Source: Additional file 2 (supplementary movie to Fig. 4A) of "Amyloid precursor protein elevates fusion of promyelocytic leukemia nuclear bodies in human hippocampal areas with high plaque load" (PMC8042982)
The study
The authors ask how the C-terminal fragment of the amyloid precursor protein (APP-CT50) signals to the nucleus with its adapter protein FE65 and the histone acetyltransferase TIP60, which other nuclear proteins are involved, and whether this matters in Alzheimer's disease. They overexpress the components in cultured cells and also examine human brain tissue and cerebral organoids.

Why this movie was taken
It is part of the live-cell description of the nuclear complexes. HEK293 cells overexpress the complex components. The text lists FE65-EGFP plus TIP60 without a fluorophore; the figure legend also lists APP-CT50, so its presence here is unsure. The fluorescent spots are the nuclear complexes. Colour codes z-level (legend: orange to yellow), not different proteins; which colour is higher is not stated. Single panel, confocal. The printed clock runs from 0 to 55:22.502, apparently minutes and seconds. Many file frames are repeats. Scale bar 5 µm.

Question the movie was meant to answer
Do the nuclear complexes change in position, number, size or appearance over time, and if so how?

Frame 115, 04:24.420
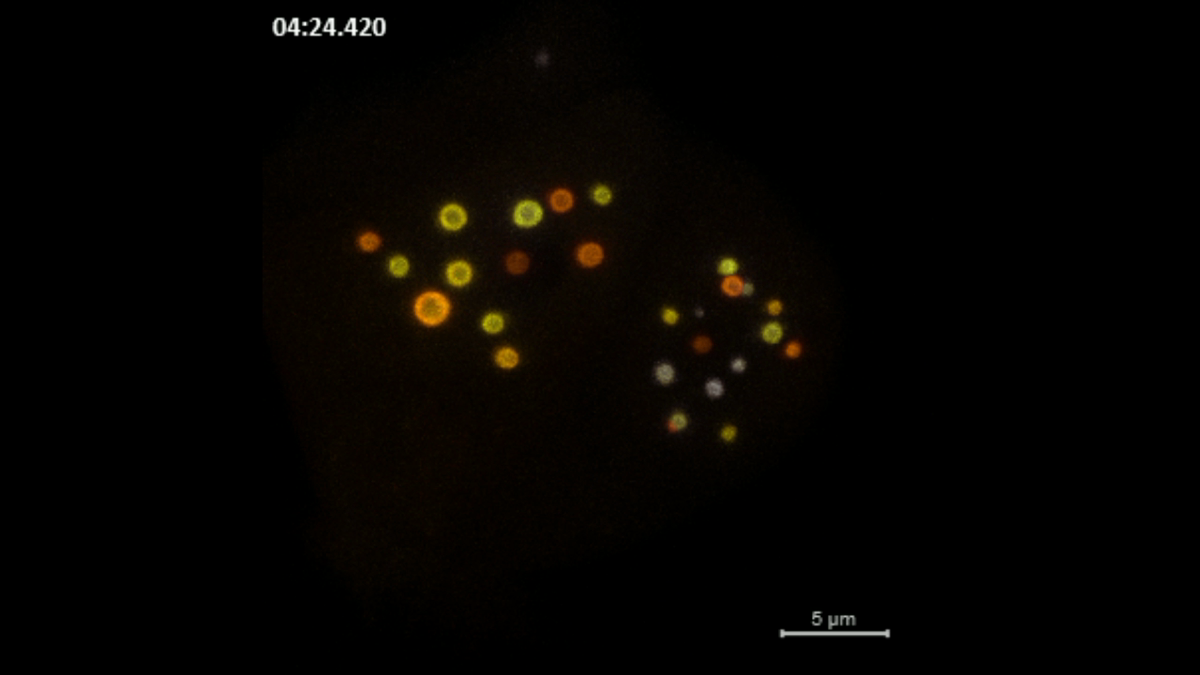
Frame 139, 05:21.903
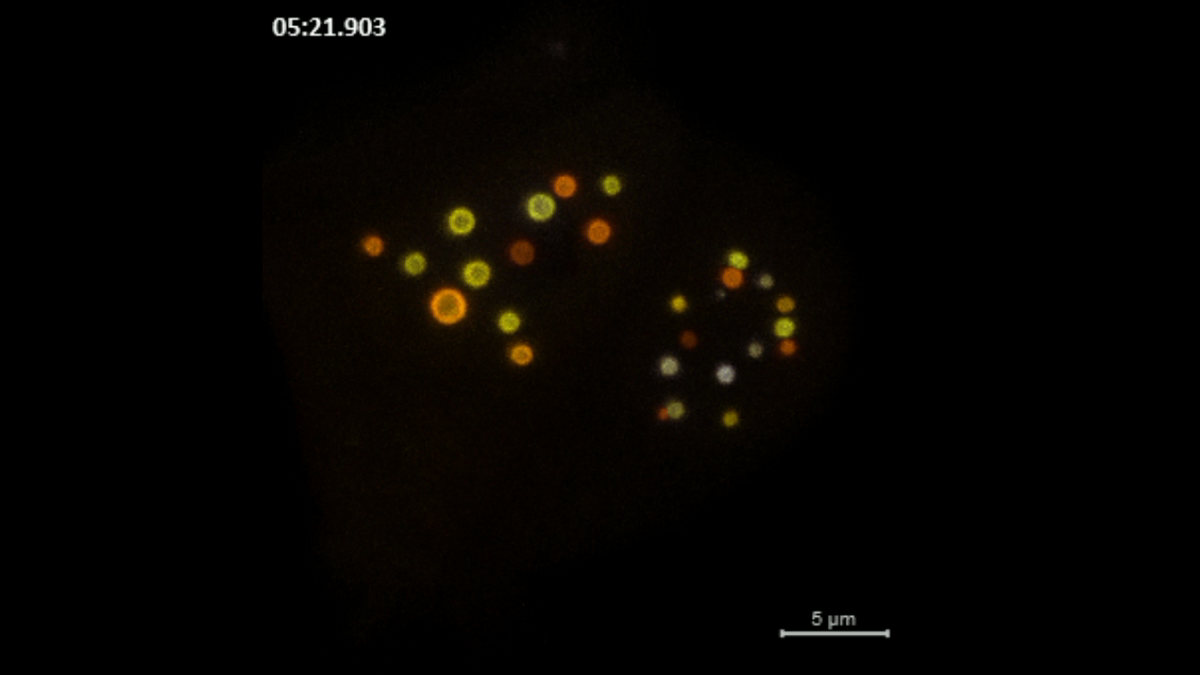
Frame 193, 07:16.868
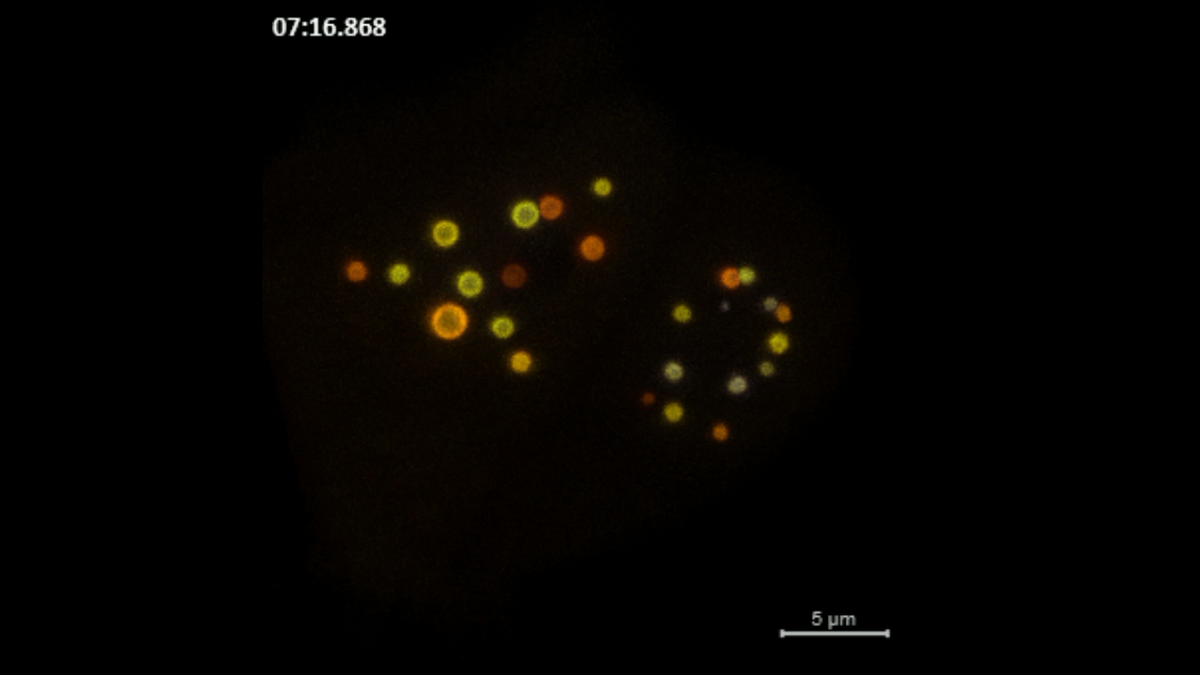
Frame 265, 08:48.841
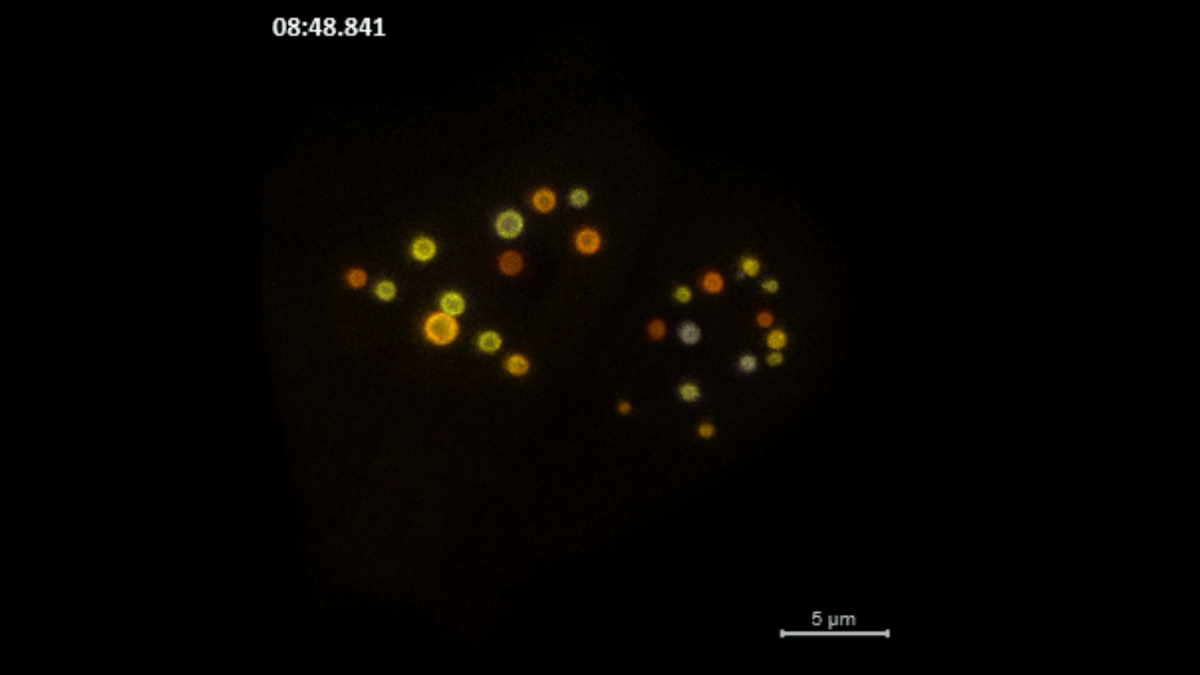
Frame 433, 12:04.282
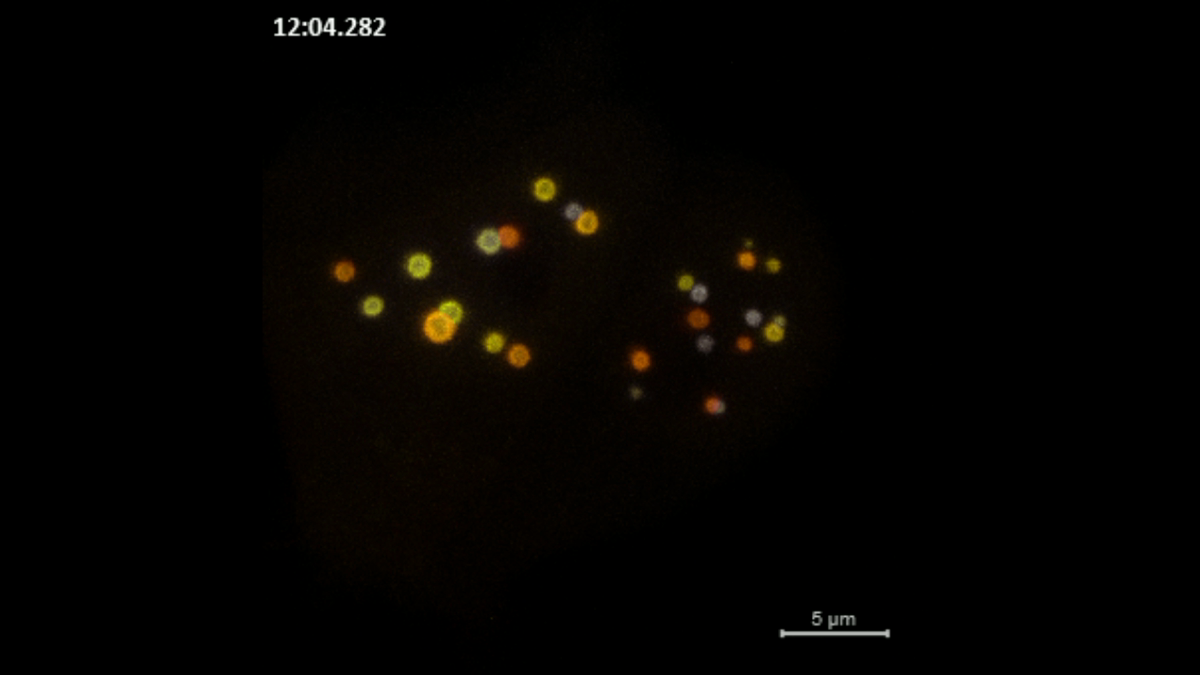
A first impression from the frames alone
Most apparent mobility of the complexes is nuclear rolling and turning in bursts. Seen in frames: complexes at opposite depths move in opposite directions, flanks swing in opposite directions around the group, and the average position can stay nearly still while members travel 2 µm or more. Cell outlines do not turn. Motion is concentrated in episodes of tens of seconds. Established knowledge: cytoskeletal motors can rotate nuclei in other cells. Inference: mobility measured in projection would overstate how far complexes move through nucleoplasm. The intrinsic motion left after rotation is removed is the useful quantity.

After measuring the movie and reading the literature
Nuclear spots move because they turn together
In the two cell nuclei of one movie, bright protein spots that seem to roam mostly keep their places relative to one another while each set turns in three dimensions, at its fastest by about 150 to 170 degrees in 12 to 14 minutes.

Three things are untested or came out mixed. No lamin or DNA marker shows that the envelope turns; the cause of turning cannot be tested; and a dark void in the left nucleus, probably a nucleolus, fits the rotation but is predicted forward in only 3 of 6 windows.

The authors describe the complexes as moving throughout the nucleoplasm. This movie shows two neighbouring HEK293 nuclei with about a dozen ring-shaped complexes each, at 290 distinct time points. I tracked the complexes, using the colour code as depth.

They do not wander separately. In 12 of 12 fitted windows, from 2 of 2 nuclei, one rigid body turning in three dimensions explains 66-98% of the displacement left after translation, and does better than on tracks sent in random directions. When the rotation was solved from image positions alone, the recovered depths matched the colour code in 7 of 7 windows tested. Spots left out of the fit were predicted better than by assuming they stay put in 9 of 9 windows, and better than by following the group in 8 of 9, three of these nearly level.

The right nucleus's complexes roll about an axis in the image plane, reaching about 170 degrees in 14 minutes. The left set turns about 150 degrees in 12 minutes, but much of its motion can be described in the image plane, and depth adds little at longer times. Colour change within single tracks is a weak witness in 7 of 12 windows. One left-nucleus track was wrongly grouped with the right in early windows; this should worsen those fits and was not rerun.

The two nuclei turn independently, which argues against stage motion. The cell outline keeps its shape, though its axis drifts about 30 degrees over the hour. That each whole nucleus turns is therefore likely but inferred. Clear bursts are not supported: speed is only slightly more uneven than Gaussian, with memory of about a minute.

Over five minutes the complexes move about 2 µm in projection and about 0.4 µm once rotation is removed. The fit hides some independent motion, so the true value may be 0.4-0.8 µm (inference). The passages found mention no correction for nuclear rotation in the source's speed comparison. Those were other cells, with a published speed about 43 times the one measured here, so this movie raises a question about it and settles nothing.

Nuclear rotation is known, and removing it from particle tracks is established. What is new is the measurement for these complexes, in one movie. A DNA or lamin label, with and without PML, would decide it.

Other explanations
1) Independent travel through nucleoplasm as the main cause: against, checks. A part remains, 0.28-0.57 µm at 5 min in four windows and underestimated. As main cause 0.03.
2) Nuclear interior turns inside a still envelope: no marker excludes it; the void speaks only about the interior and is mixed. 0.12.
3) Whole cell rolls or stage tilts: outline keeps its general shape and the nuclei are uncorrelated. Against this rejection: outline axis drifts about 30 deg while its thresholded area falls with fading, so slow cell movement may add a little. 0.05.
4) Overfitting of few spots: the fit does absorb part of incoherent motion, but surrogates leave larger residuals in 12 of 12 windows, and depth matches unused colour in 7 of 7. 0.03.
5) Nuclear deformation on top of rotation: residuals exceed the planted noise floor; probable small addition, not separable from true spot motion.

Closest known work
Nearest, opened: PMC12387757, nuclei of single Caco-2 cells rotate about 50 deg/h on average, clockwise, actomyosin-driven, hours long. Same: nucleus turns inside the cell. Differs: followed in the image plane and averaged over 10 h; here out-of-plane turning with fastest stretches near 12 deg/min, so the rates are not like for like.
Opened: PMC535927, nuclear particles tracked in 4-D after rigid registration on Hoechst to remove nuclear translation and rotation. Same correction principle; other particles.
Opened: PMC2824845, CBP bodies in HEK293, some moving at least 1 µm and others static; no rotation in the passages found. PMC3715505, AICD/Fe65/Tip60 spheres, no mobility or rotation found. PMC10022681 and PMC9840208, no match.
Not opened: PMC3783399 (opening only).
Left as new: measured 3D turning of FE65/TIP60 complex constellations and how little motion remains without it. Dynein or LINC drive is a memory lead only.

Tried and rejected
Detectors that split rings, and one run with no output, replaced. In-plane rotation alone: explains 6-17% in the right nucleus at 34-115 s but most of the explainable motion in the left. Strong bursts: only mildly above Gaussian. Void as a decisive marker: 3 of 6 forward predictions. Colour change within tracks as proof of rolling: weak in 7 of 12 windows. Shared rotation of both nuclei: none. Late right nucleus: too few spots in 3 windows. Track 2 assigned to the wrong nucleus: found on review, not rerun.

